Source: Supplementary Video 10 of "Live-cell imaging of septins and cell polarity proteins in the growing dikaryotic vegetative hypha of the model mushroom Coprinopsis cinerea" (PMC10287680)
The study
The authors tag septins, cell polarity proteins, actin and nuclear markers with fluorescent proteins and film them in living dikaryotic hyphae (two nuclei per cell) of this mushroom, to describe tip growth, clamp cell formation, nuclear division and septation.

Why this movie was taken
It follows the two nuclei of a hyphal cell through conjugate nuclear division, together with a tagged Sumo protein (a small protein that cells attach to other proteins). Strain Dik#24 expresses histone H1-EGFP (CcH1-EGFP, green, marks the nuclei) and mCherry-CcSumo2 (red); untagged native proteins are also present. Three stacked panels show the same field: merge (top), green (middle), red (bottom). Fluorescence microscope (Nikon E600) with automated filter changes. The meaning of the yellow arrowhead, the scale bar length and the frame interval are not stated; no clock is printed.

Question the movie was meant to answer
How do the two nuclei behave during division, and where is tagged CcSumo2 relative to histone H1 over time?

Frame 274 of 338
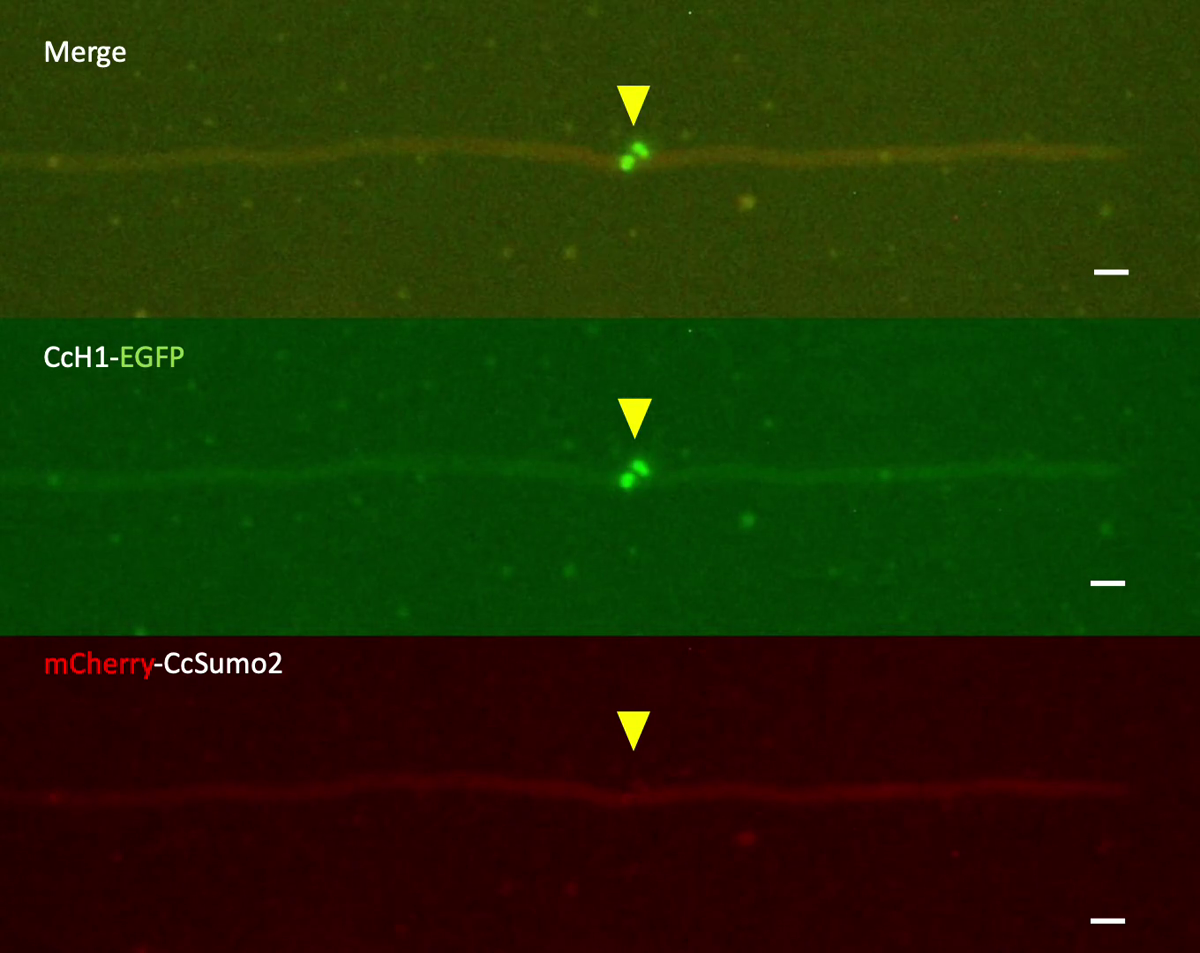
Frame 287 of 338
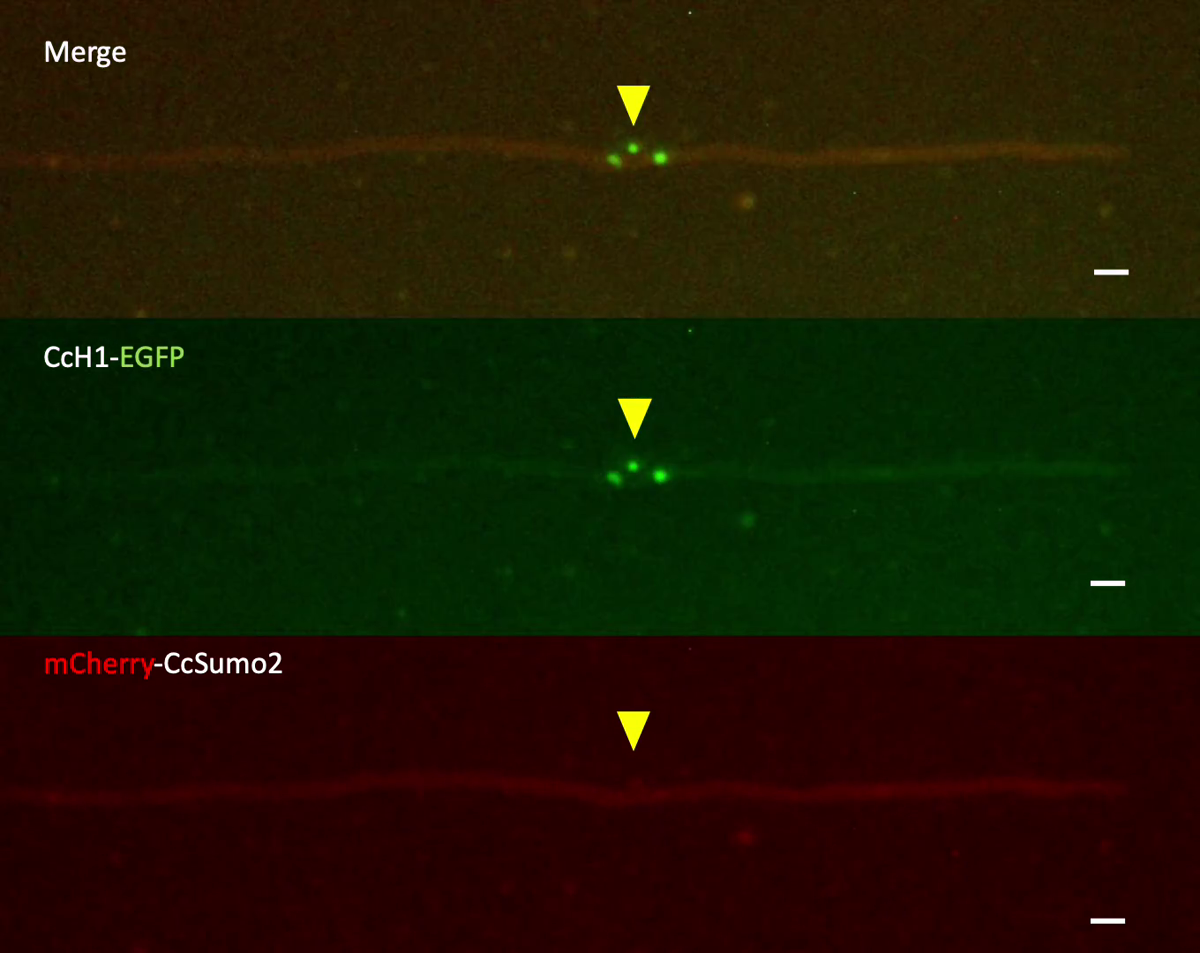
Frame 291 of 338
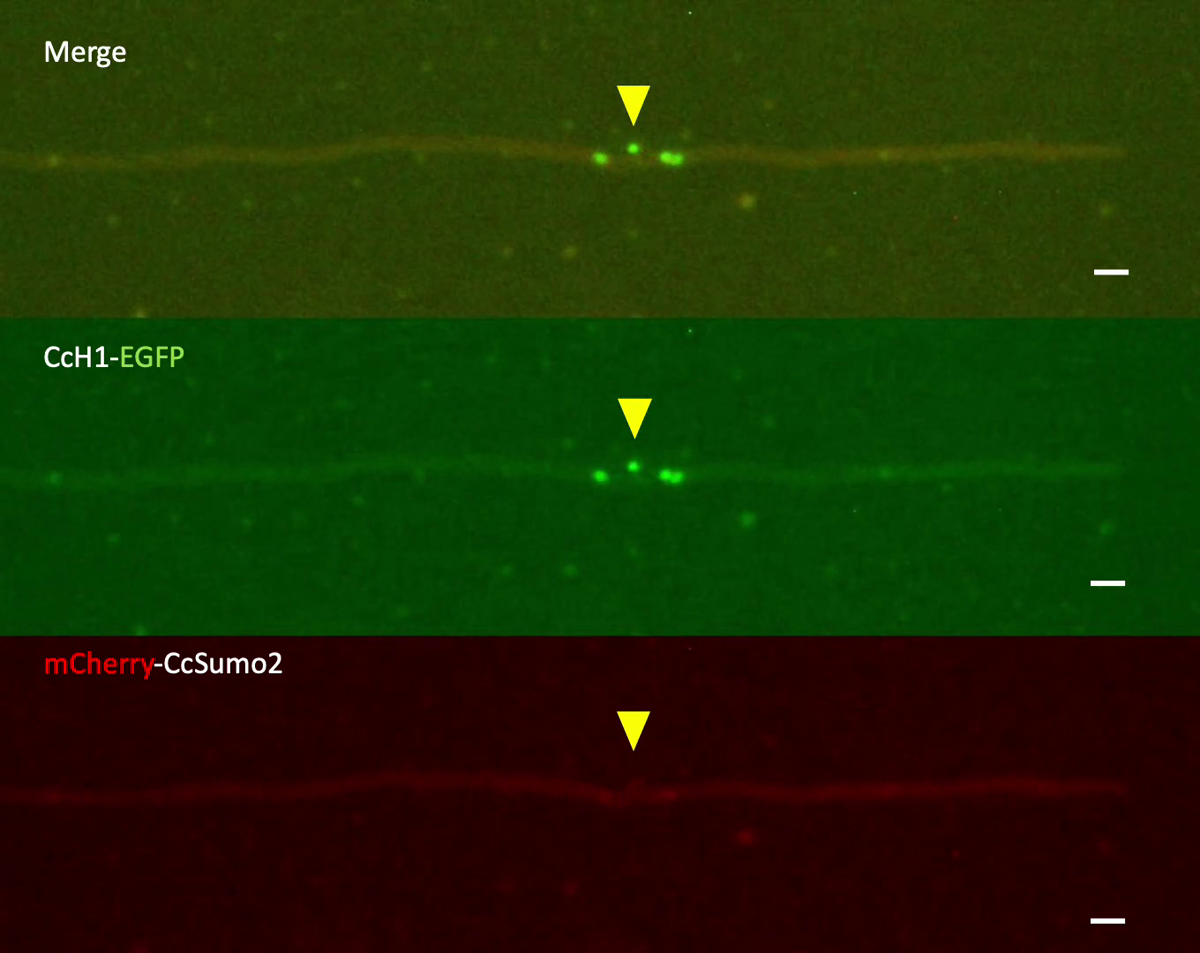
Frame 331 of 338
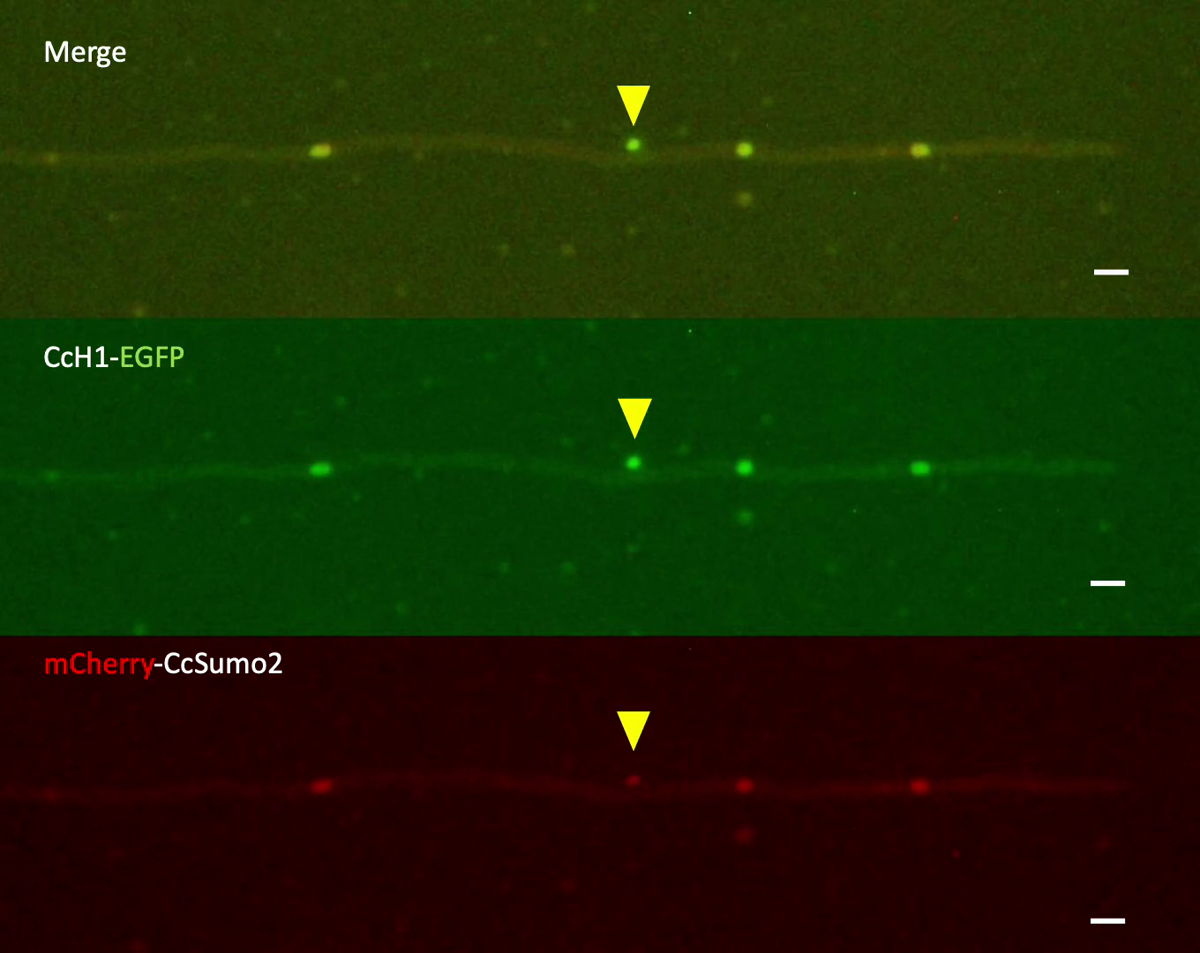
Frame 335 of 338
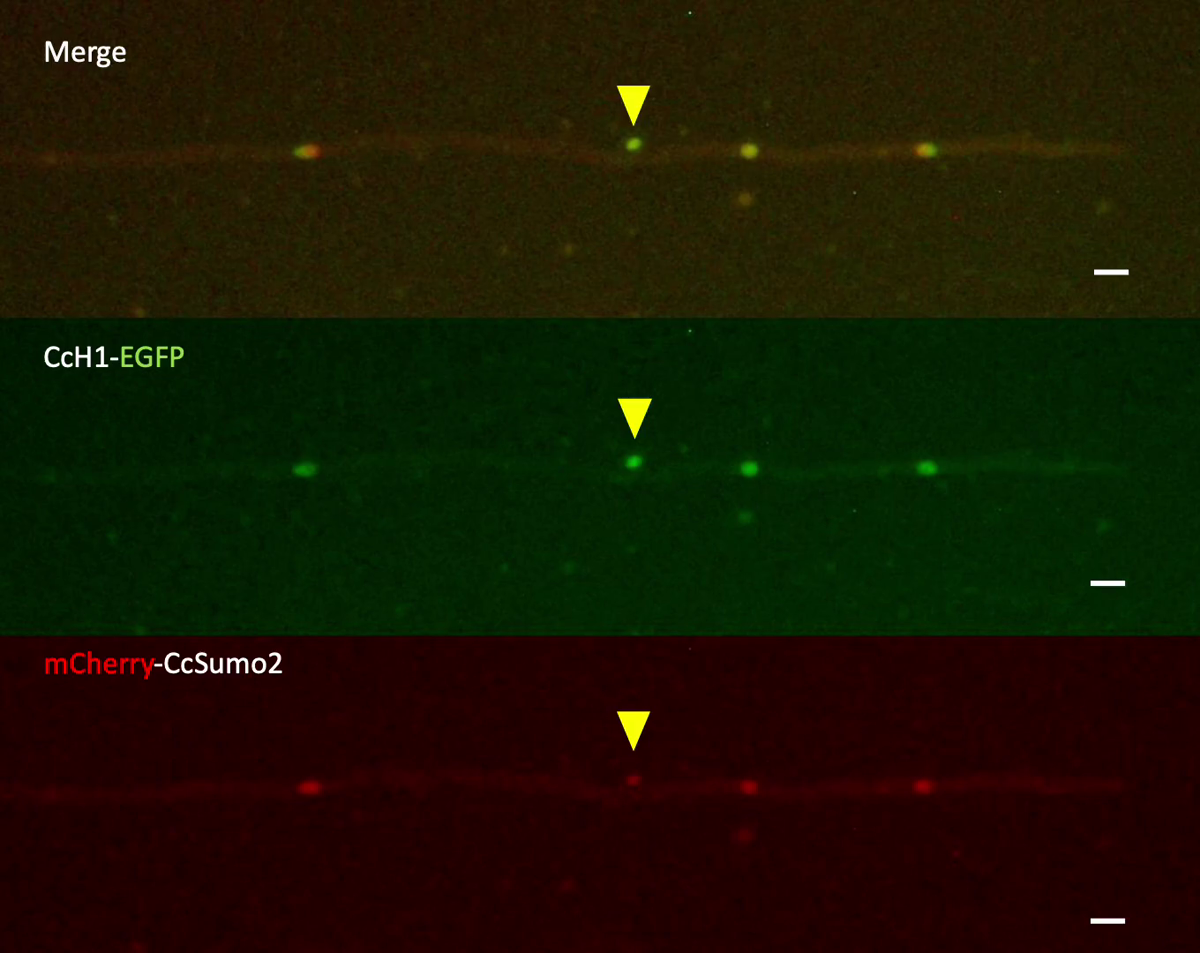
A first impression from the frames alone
Two daughters run apart as near mirror images, far beyond a plausible spindle length, and slow down together. Seen: using the 10 µm bar, the rear and leading daughters lie about 30 µm from the division site at 300, about 60 µm at 308, about 70 to 75 µm at 317 and slightly under 80 µm at 326. Distances match on the two sides at each point, including the shared slowdown. Only by 331 to 335 does the rear one pull ahead. Inference: these are probably sisters from the main-axis spindle. Their total separation exceeds 100 µm by 308, so spindle elongation alone seems unlikely. The symmetry suggests matched astral or cortical pulling with a common switch-off, or a persistent bundle between them. My notes stressed the later asymmetry, but the long symmetric phase is more surprising.

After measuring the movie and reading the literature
Matched daughter run seen in one cell only
In one mushroom cell two daughter nuclei ran about 80 micrometres in opposite directions almost in step, but in the only other division that could be fully measured the forward one went more than twice as far, so the equal distances are not a rule.

The tests that would decide the mechanism cannot be run here: there is no microtubule or motor label, no laser cut, and no second division of this strain. The test of generality could be run on one other division, and equal distances failed it.

When a mushroom hyphal cell divides, one of its two nuclei divides in the clamp cell and the other in the main tube. The first reader saw two daughters run apart over equal distances and proposed matched pulling or a bundle between them.

The movement is real in this one cell. With the title card's scale (10 µm, 1 min) and repeated frames removed, rear and leading daughters lie 30.3 and 32.6 µm from the clamp at frame 297, 61.8 and 64.1 at 308, and 79.4 and 79.4 at 318. Drift is about 1 µm. The match is poorer in the first two minutes, ratio 1.2 to 1.8 depending on the origin. The step correlation of 0.85 falls to 0.58 once the common rise and fall is removed.

The two are probably sisters. The main-tube pair separates below the clamp pair, a clamp-derived nucleus overlaps the forward one at 287, and the outer, lower spot emerges ahead. The authors assign the outer pair as sisters in Movie 11 (Fig. 3c). The overlap keeps this an inference.

Equal distance is found in 1 of 2 fully measured divisions. In Movie 11 the forward daughter is at 36.8 µm when the rear is at 11.9, and at 68.1 when the rear is at 28.4; a shifted origin does not remove this. Movie 9 is ambiguous: its visible forward nucleus may be either of two, and one choice gives ratios of only 1.1 to 1.7. Movies 1, 2 and 3 cannot test it.

Timing is more alike than distance. Half of the run is complete at 4.8 and 4.8 min in Movie 10 and 2.4 and 2.0 min in Movie 11. But this is two divisions, it depends on the chosen window, and step correlation in Movie 11 is just 0.47. A common start at mitotic exit with separate pulling on each side would suffice, but is untested.

The source paper describes the run and plots unequal arms for Movie 11. The nearest outside paper opened, on Schizophyllum, describes sisters quickly separating to apical and subapical regions; a review links this to extensive spindle elongation with astral microtubules. What remains is a set of distances in one cell. Strain or cell differences could explain the contrast, so I do not claim that symmetry is always chance, only that it is not general. Low interest.

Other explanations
(1) Obligatory coupling (midzone bundle or symmetric spindle) giving equal distances: about 5%. For: Movie 10, 297 to 324 (1 of 2 divisions). Against: Movie 11, 2 to 3 fold difference.
(2) Equal-strength astral/cortical pulling specific to this strain or cell: about 10%. For: step correlation 0.85 in Movie 10. Against: nothing direct; needs more Dik#24 divisions, which do not exist in the set (only Movie 10).
(3) Drift, focus or repeated frames: under 2%.
(4) Tracking of non-sisters after the 287 overlap: about 15%, independent of the others.
(5) Bulk cytoplasmic flow: untested; one-way flow cannot give opposed runs with a stationary clamp nucleus (inference).

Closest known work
PMC10287680 (opened; source): same species, same marker, sister assignment and kymograph of the two-way run. Differs: plotted division is unequal.
PMC10671879 (opened): Schizophyllum commune, nearest outside paper; sisters from the division in the hypha are 'quickly separated' to the apical and subapical parts while one clamp-derived nucleus follows. Same event; no distance comparison in the passages read.
PMC8950801 (opened): review; the fast telophase movement in S. commune is described as an extensive anaphase spindle elongation helped by astral microtubules and possibly several kinesins plus dynein. Covers long separation; not equal distances in the passages read.
PMC5192431 (search abstract only): anaphase B mechanisms.
Left as new: the distances and the similar timing in two divisions, a small quantitative addition.

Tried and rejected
First-pass peak finding cut off the nuclear row (y<490) and was redone; the small-window debris argmax in a check was unstable, so the peak list was used.
Movie 9: followed by mCherry-CcSumo1 return. The rear daughter is mostly at 22 to 34 µm from 481 to 503 and plateaus near 50 to 55 µm from 545. A forward nucleus goes from 27 to 53 µm. If that nucleus is the leading sister, early ratios are only about 1.1 to 1.7, nearer to Movie 10 and against my reading; if it is the clamp-derived one (no second nucleus follows it in the field), the leader had already gone ahead. Faint spots at 35 µm (477) and 49 µm (483) are near noise. Counted as ambiguous.
Movies 1, 2 and 3: not testable.
Tip proximity as the cause of slowing: hypha fades at about x=1115 px but no brightfield shows a tip.

